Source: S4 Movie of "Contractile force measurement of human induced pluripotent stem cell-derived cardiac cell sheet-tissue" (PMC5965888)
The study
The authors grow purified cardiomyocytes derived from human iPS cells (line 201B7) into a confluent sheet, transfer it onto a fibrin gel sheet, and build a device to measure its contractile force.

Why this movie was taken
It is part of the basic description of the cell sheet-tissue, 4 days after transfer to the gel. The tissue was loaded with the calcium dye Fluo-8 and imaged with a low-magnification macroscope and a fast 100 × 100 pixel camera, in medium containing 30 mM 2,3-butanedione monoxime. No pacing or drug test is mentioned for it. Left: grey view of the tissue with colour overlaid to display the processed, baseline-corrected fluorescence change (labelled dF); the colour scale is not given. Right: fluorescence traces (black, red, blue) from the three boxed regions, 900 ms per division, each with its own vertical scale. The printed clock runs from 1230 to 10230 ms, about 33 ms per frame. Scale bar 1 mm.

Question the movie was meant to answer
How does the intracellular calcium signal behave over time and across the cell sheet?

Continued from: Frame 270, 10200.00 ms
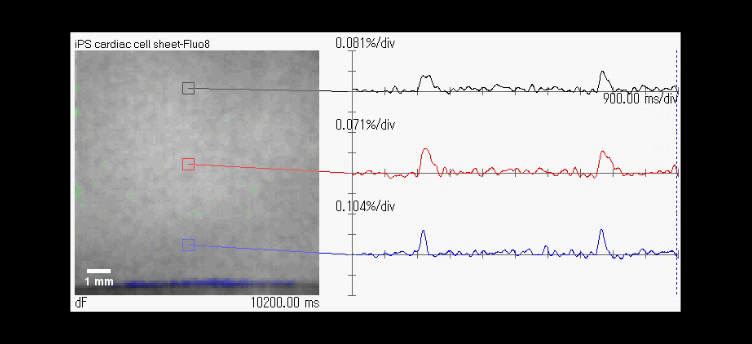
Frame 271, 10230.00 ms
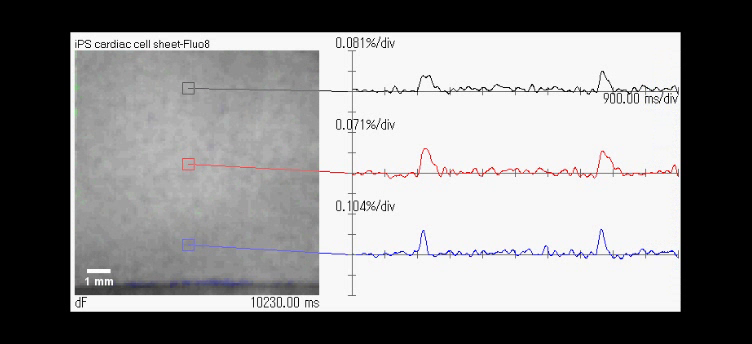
The sheet stays in diastole through this last 33 ms, its cardiomyocytes holding cytosolic calcium low with no third beat. The few remaining specks of Fluo-8 signal fade almost completely without recruiting their neighbours, so the small late bump in the middle region's trace led to no propagated calcium transient before the recording stopped.

The lower border signal loses more than half its extent within this single frame, yet no calcium transient has just ended. An abrupt loss by itself therefore does not prove relaxing muscle; drift, vibration or a display-threshold effect can cause one. The evidence for residual contraction rests instead on the strong core of opposite sign that appeared with calcium in both beats and at no other time.

Underneath, the sarcoplasmic reticulum is probably loaded and the membrane still below threshold. If the roughly 5 s interval held, the next beat would come near 13 s, but this recording contains only one full cycle.

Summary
The sheet works as a connected layer of human iPS-derived cardiomyocytes. In such cells, an action potential opens L-type channels, calcium entry triggers sarcoplasmic reticulum release, and SERCA and sodium-calcium exchange clear it; gap junctions pass excitation between cells. Here Fluo-8 reports only the calcium part.

The cells rested at low calcium until about 3.0 s. Calcium then rose in patches at 3090 ms and covered most of the field by 3190 ms. The lower tissue was nearly at baseline by 3330 ms, the centre kept a visible signal longest, and the beat was nearly over by 3590 ms. After more than 4 s of diastole, a second beat began near 8.0 s, spread widely by 8130 ms, and again cleared first in the lower tissue, ending near 8.7 s. No third beat came before 10230 ms. With no pacing mentioned, the beating was probably spontaneous, and butanedione monoxime may have slowed it or altered the transients. A strong signal along the lower border accompanied both beats only, which fits some residual contraction; a weaker border flicker every 0.2 s ran on between beats and is probably vibration or an imaging rhythm.

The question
The movie answers this partly. Over time, calcium stays low and rises in two brief transients about 5 s apart, shown by all three traces and the quiet frames at 1230, 7000 and 10230 ms. Across the sheet, the rise is nearly simultaneous (3090–3190 and 8030–8130 ms), which fits electrical coupling, but the decline is uneven: lower tissue clears first in both beats. The centre looks last on the display (3390 and 8330 ms), yet by the traces it outlasts the weak upper region only in the second beat. The movie does not settle where beats start or how fast they spread, because no sharp front appears and the signal is weak, roughly 0.1%. One full cycle cannot establish rhythm, and Fluo-8 changes here are not absolute calcium levels.

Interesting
First, the lower tissue had shorter transients in both beats, about 0.15 s at half height against 0.25 to 0.33 s in the other two regions. Earlier repolarization or faster clearance could explain this. I am fairly sure of the pattern but unsure of its cause, since movement of the nearby edge recurs with each beat and could distort it. All three are short beside the roughly 1.4 s (to 80% recovery) reported for another iPS-derived cardiomyocyte layer paced every 2 s [PMC9830584], so butanedione monoxime may contribute. Test with ratiometric calcium and voltage imaging, then rotate the sheet.

Second, lower tissue toward the edge on the boxes' side filled late, by about 40 ms over roughly 6 mm, and cleared relatively late in both beats. This could mean excitation arriving from the opposite lower side, or slower conduction. Confidence is moderate, because a display threshold and edge movement could mimic part of it. Test with faster voltage mapping, point pacing and connexin 43 staining.

Third, the middle region's second transient had a lower peak and a clearer shoulder than its first, perhaps from variable store release or repolarization. Confidence is low with two beats and noisy traces. Test with long paced recordings, caffeine to assess stores, and blebbistatin instead of butanedione monoxime.

